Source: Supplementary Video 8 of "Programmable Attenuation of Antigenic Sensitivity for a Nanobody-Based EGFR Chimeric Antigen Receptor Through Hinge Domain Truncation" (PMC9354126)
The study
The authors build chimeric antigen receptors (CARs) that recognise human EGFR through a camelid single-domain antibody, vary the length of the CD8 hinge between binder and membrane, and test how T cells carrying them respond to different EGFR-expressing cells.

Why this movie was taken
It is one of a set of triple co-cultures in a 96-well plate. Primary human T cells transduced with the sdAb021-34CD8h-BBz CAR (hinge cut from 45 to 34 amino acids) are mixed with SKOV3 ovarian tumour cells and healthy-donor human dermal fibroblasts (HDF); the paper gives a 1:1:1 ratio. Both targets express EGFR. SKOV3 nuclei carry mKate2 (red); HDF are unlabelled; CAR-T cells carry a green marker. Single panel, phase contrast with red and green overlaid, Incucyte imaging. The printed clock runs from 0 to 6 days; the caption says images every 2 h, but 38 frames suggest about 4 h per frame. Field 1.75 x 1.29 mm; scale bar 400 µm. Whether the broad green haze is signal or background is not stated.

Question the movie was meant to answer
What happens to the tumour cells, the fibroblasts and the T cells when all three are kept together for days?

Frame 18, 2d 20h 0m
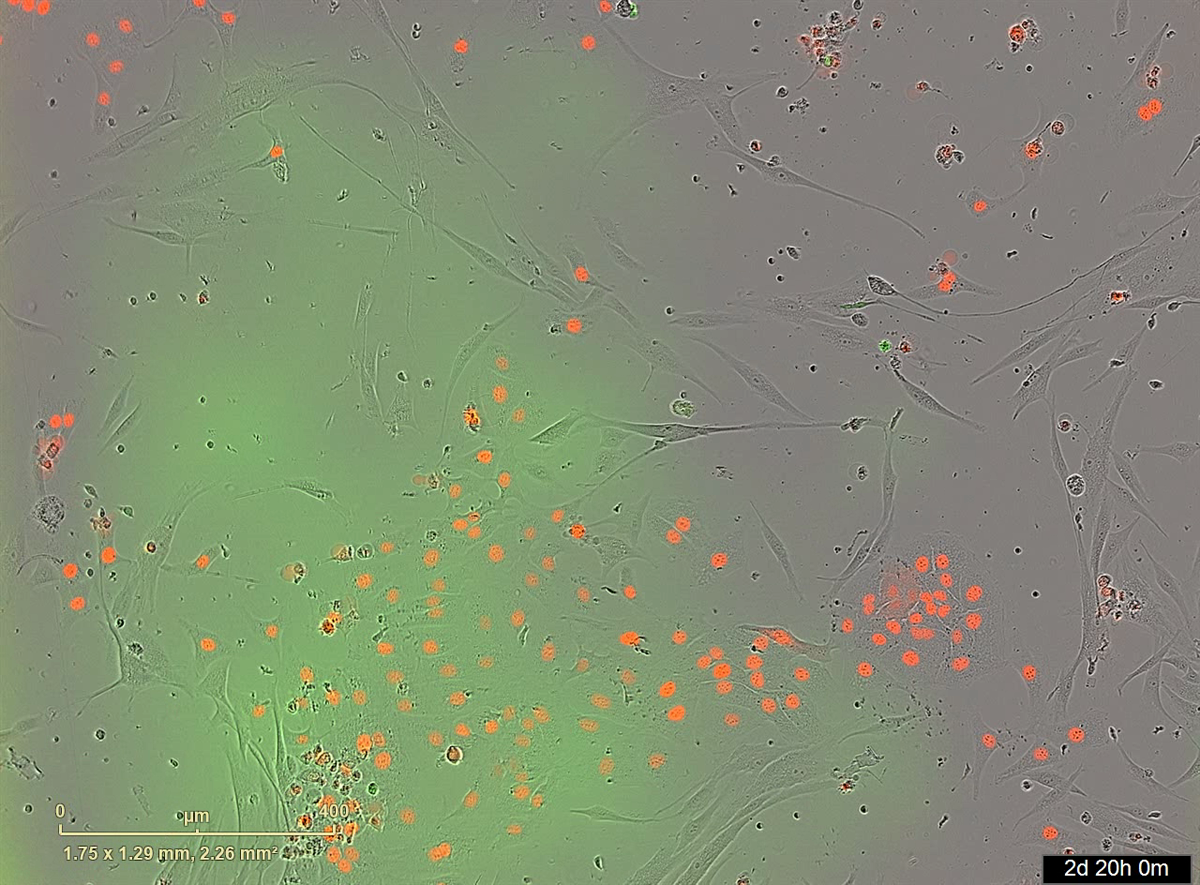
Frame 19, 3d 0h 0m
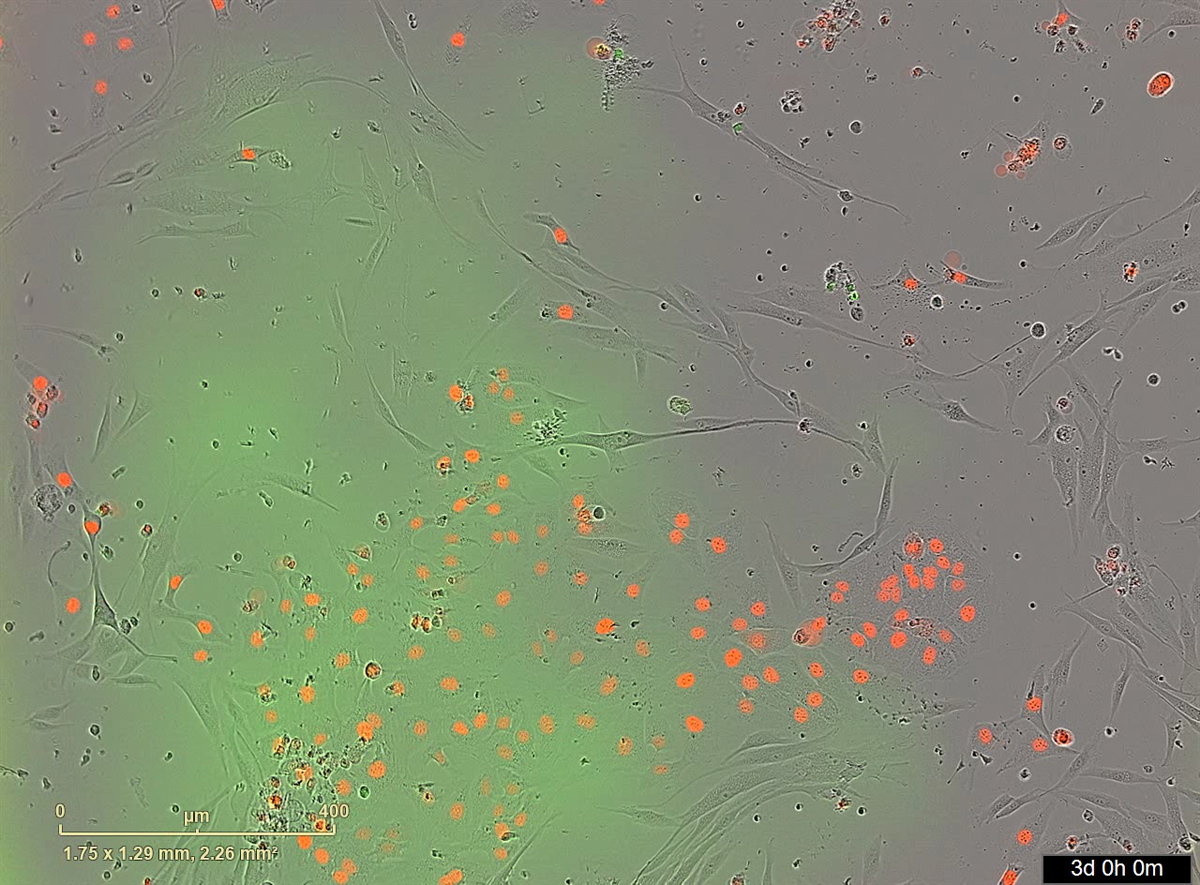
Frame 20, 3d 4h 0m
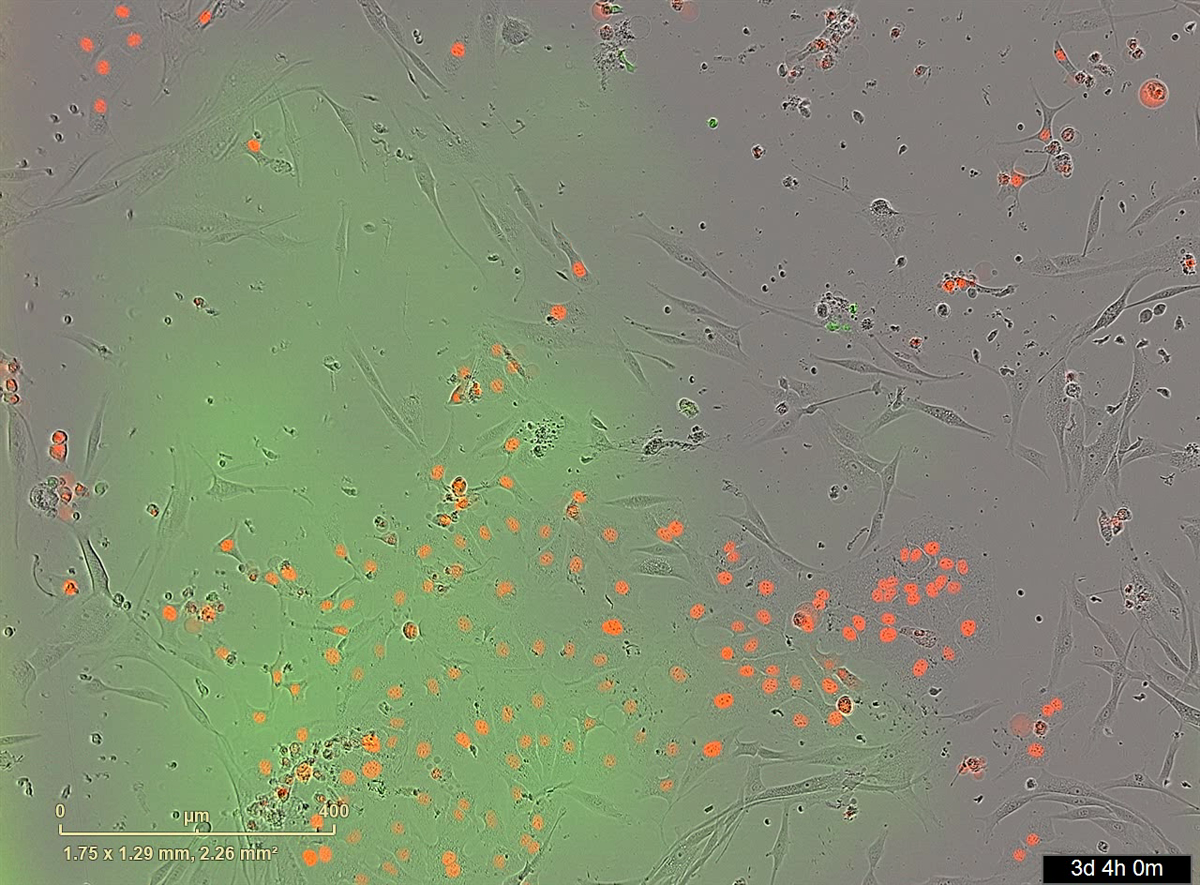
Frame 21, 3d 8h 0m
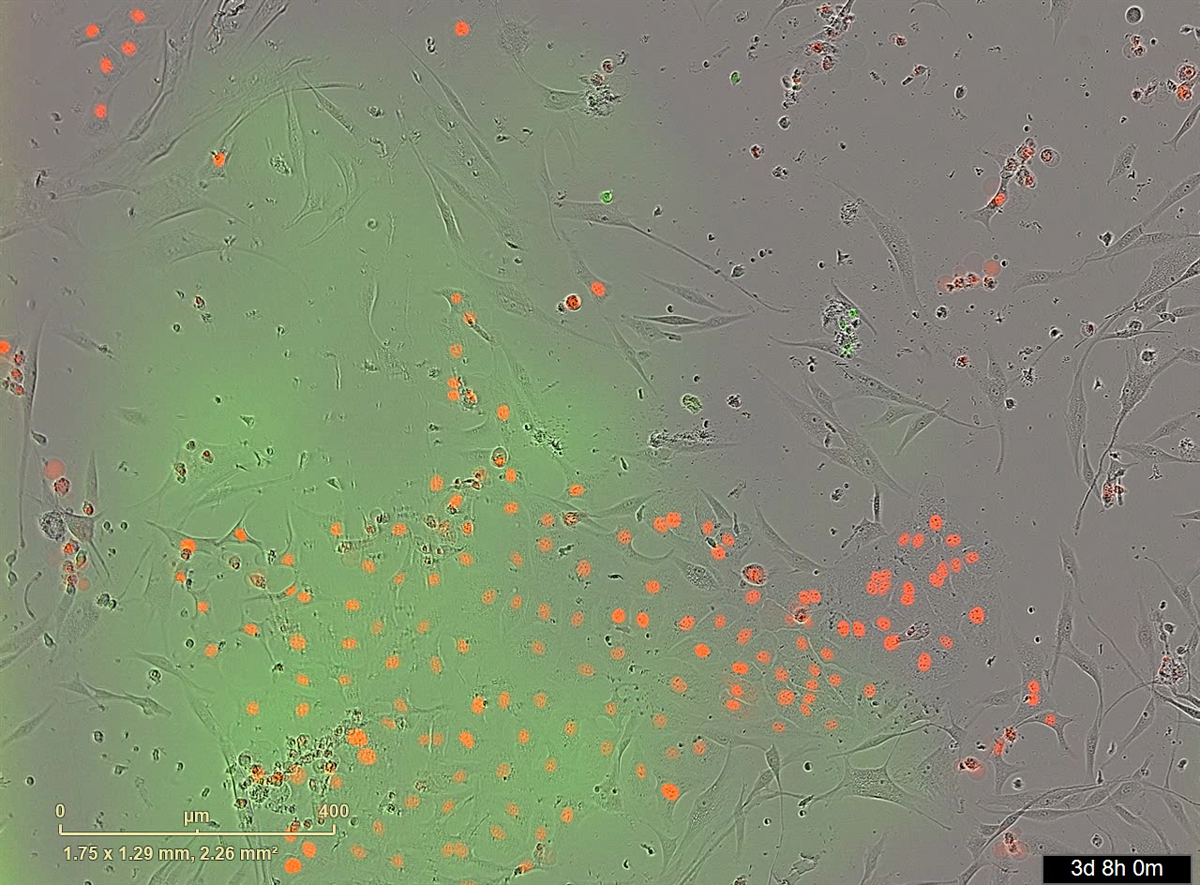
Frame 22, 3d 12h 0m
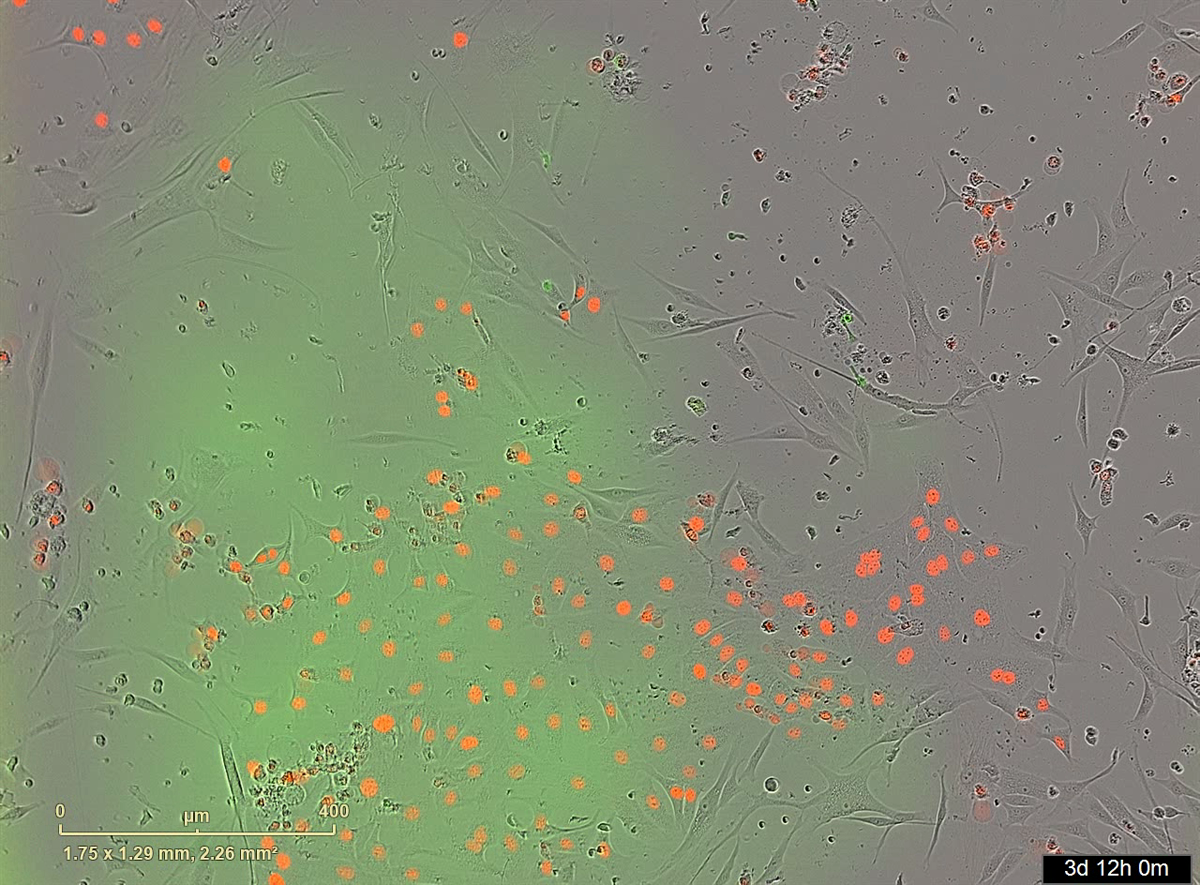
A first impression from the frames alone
A late debris clump seems to grow around an earlier T-cell-like cluster, with tumour debris moving to it. Seen: small bodies, a few marker-positive, gather above the smaller island from about 2d 20h to 3d 4h, with little mKate2 at first. A cluster stays near this place for days. A separate mKate2-rich clump lower down shifts about 100 µm toward it and appears to merge between about 5d 0h and 5d 12h. Inference: the persistent cluster may act as a nucleation site that collects antigen-bearing remains, so clumping may be active gathering rather than debris settling. T-cell adhesion, T-cell traction or fibroblast pulling could supply the force.

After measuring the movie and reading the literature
Killed-tumour clump joins an older T-cell-like cluster
In one event, a clump of tumour remains and attached cells moved about 150-190 µm in half a day and fused with an older T-cell-like cluster, but 204 tracked clump steps in three films showed no measurable preference for moving toward the nearest clump.

The event is real, but it is one event. From 2d 20h (frame 18) small dark bodies, a few carrying the green T-cell marker, collect over fibroblasts above the smaller tumour island, and the cluster can be followed near that place to the end. For more than two days it holds almost no mKate2. The red-rich clump comes from the smaller island itself, which collapses at 4d 8h-4d 12h into a ball of red remnants and dark bodies. Its distance to the older cluster is about 225 µm at 4d 20h, 150-160 µm at 5d 0h-5d 4h and 40 µm at 5d 8h. Red appears in the cluster in the same interval, and by 5d 12h there is one mass. Distances within single frames are not affected by stage jitter.

Settling and a newly formed final clump are therefore unlikely. The cause is untested: no adhesion block, no T-cell force block and no rapid imaging exist here. The idea that the older cluster actively gathers remains gets no support from the available test. In Videos 8, 7 and 9, 109 of 204 clump steps went toward the nearest clump and 95 away (3.2 ± 2.5 µm per 4 h). The same code detects an added drift of 5 µm per 4 h. Red-rich clumps went toward the nearest red-poor clump in 30 of 60 steps. Weaknesses: fusing steps are excluded, Video 8 gives only 22 red-to-poor steps, and Video 7 leans toward attraction (z = 1.75). A moderate pull is not excluded. The larger red clump nearby did not join and broke up. Random walkers at the starting distance meet in about 6-17% of runs over 12-24 h, so with several clumps chance encounter plus adhesion is enough.

Fibroblasts are not generally required. Clumps fuse in Video 7 where spread fibroblasts are almost gone, and clusters form, move and probably fuse in Video 2 without fibroblasts. Neighbouring clumps also join in Video 9. The exact sequence, red-poor seed then red arrival, was seen in none of the four other movies. Fibroblasts radiating from the fused clump could still anchor it.

The paper pictures end-state clumps in Figure 6 and Supplementary Figure 8 but does not describe their history. The nearest paper opened, PMC6891905, already reports CAR-T clusters merging and carrying tumour cells around. What is left is a different setting and one example. The finding is ordinary.

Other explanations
1) Active gathering by the seed (chemokine swarming or directed pull), about 15%. For: one red clump ended there and stayed; directional means are weakly positive. Against: 109 of 204 steps toward neighbours, 30 of 60 from red-rich to red-poor; the larger red clump nearby did not join (298, 311, 377, 265 µm at frames 30-33, then broke up). Only this seed was followed.
2) Fibroblast traction or tethering, about 10%. For: fibroblasts radiate from the fused clump at frames 34-37. Against as a requirement: fusion in Video 7 after fibroblast loss and clustering without fibroblasts in Video 2. Not tested for this event.
3) Passive settling, flow or stage shift, about 3%. Against: within-frame distance shrinks while other clumps go elsewhere.
4) Final clump formed anew, about 2%. Against: the seed is followed back to frame 18.

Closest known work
PMC6891905 (opened at passages), the nearest: CAR T cells on micropatterned tumour islands form small clusters that merge into one, and tumour cells are 'often lifted from the spots and carried around by the CAR T cell clusters'. Same: cluster fusion and transport of tumour cells. Differs: myeloma cells, 18 h, microfluidic chamber, no fibroblasts. Left as new: only the setting (days, adherent SKOV3, surviving fibroblasts) and one example of a long-lived red-poor cluster receiving a red clump.
PMC7669268 (opened at passages): CTL and human CAR T cells recruit further T cells by homotypic signalling, partly CCL3/CCL4. Bears on rival 1; single T cells, not debris clumps.
PMC6143661 (not opened, abstract): LFA-1/ICAM-1-dependent T-cell aggregates in tumours.
PMC6590889 (not opened, abstract): dermal fibroblasts speed coalescence of breast cancer cells in Matrigel; bears on rival 2, no T cells mentioned.

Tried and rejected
Unrestricted whole-frame registration failed at late frames (shifts of 50-110 px); a ±25 px search was used but its peaks are weak late, so within-frame distances carry the event. Texture counting cannot separate clumps from dense living cells in mock Video 6, so it is not used as a negative. Green content of the seed was dropped: no green spot found at the seed after frame 31. The first directional test (208 steps, 2.8 ± 2.4 µm per 4 h) was rerun with a wider scale-bar mask and injected attraction (204 steps), with the same result. The automatic fusion/split count missed the reported event and is only indicative.

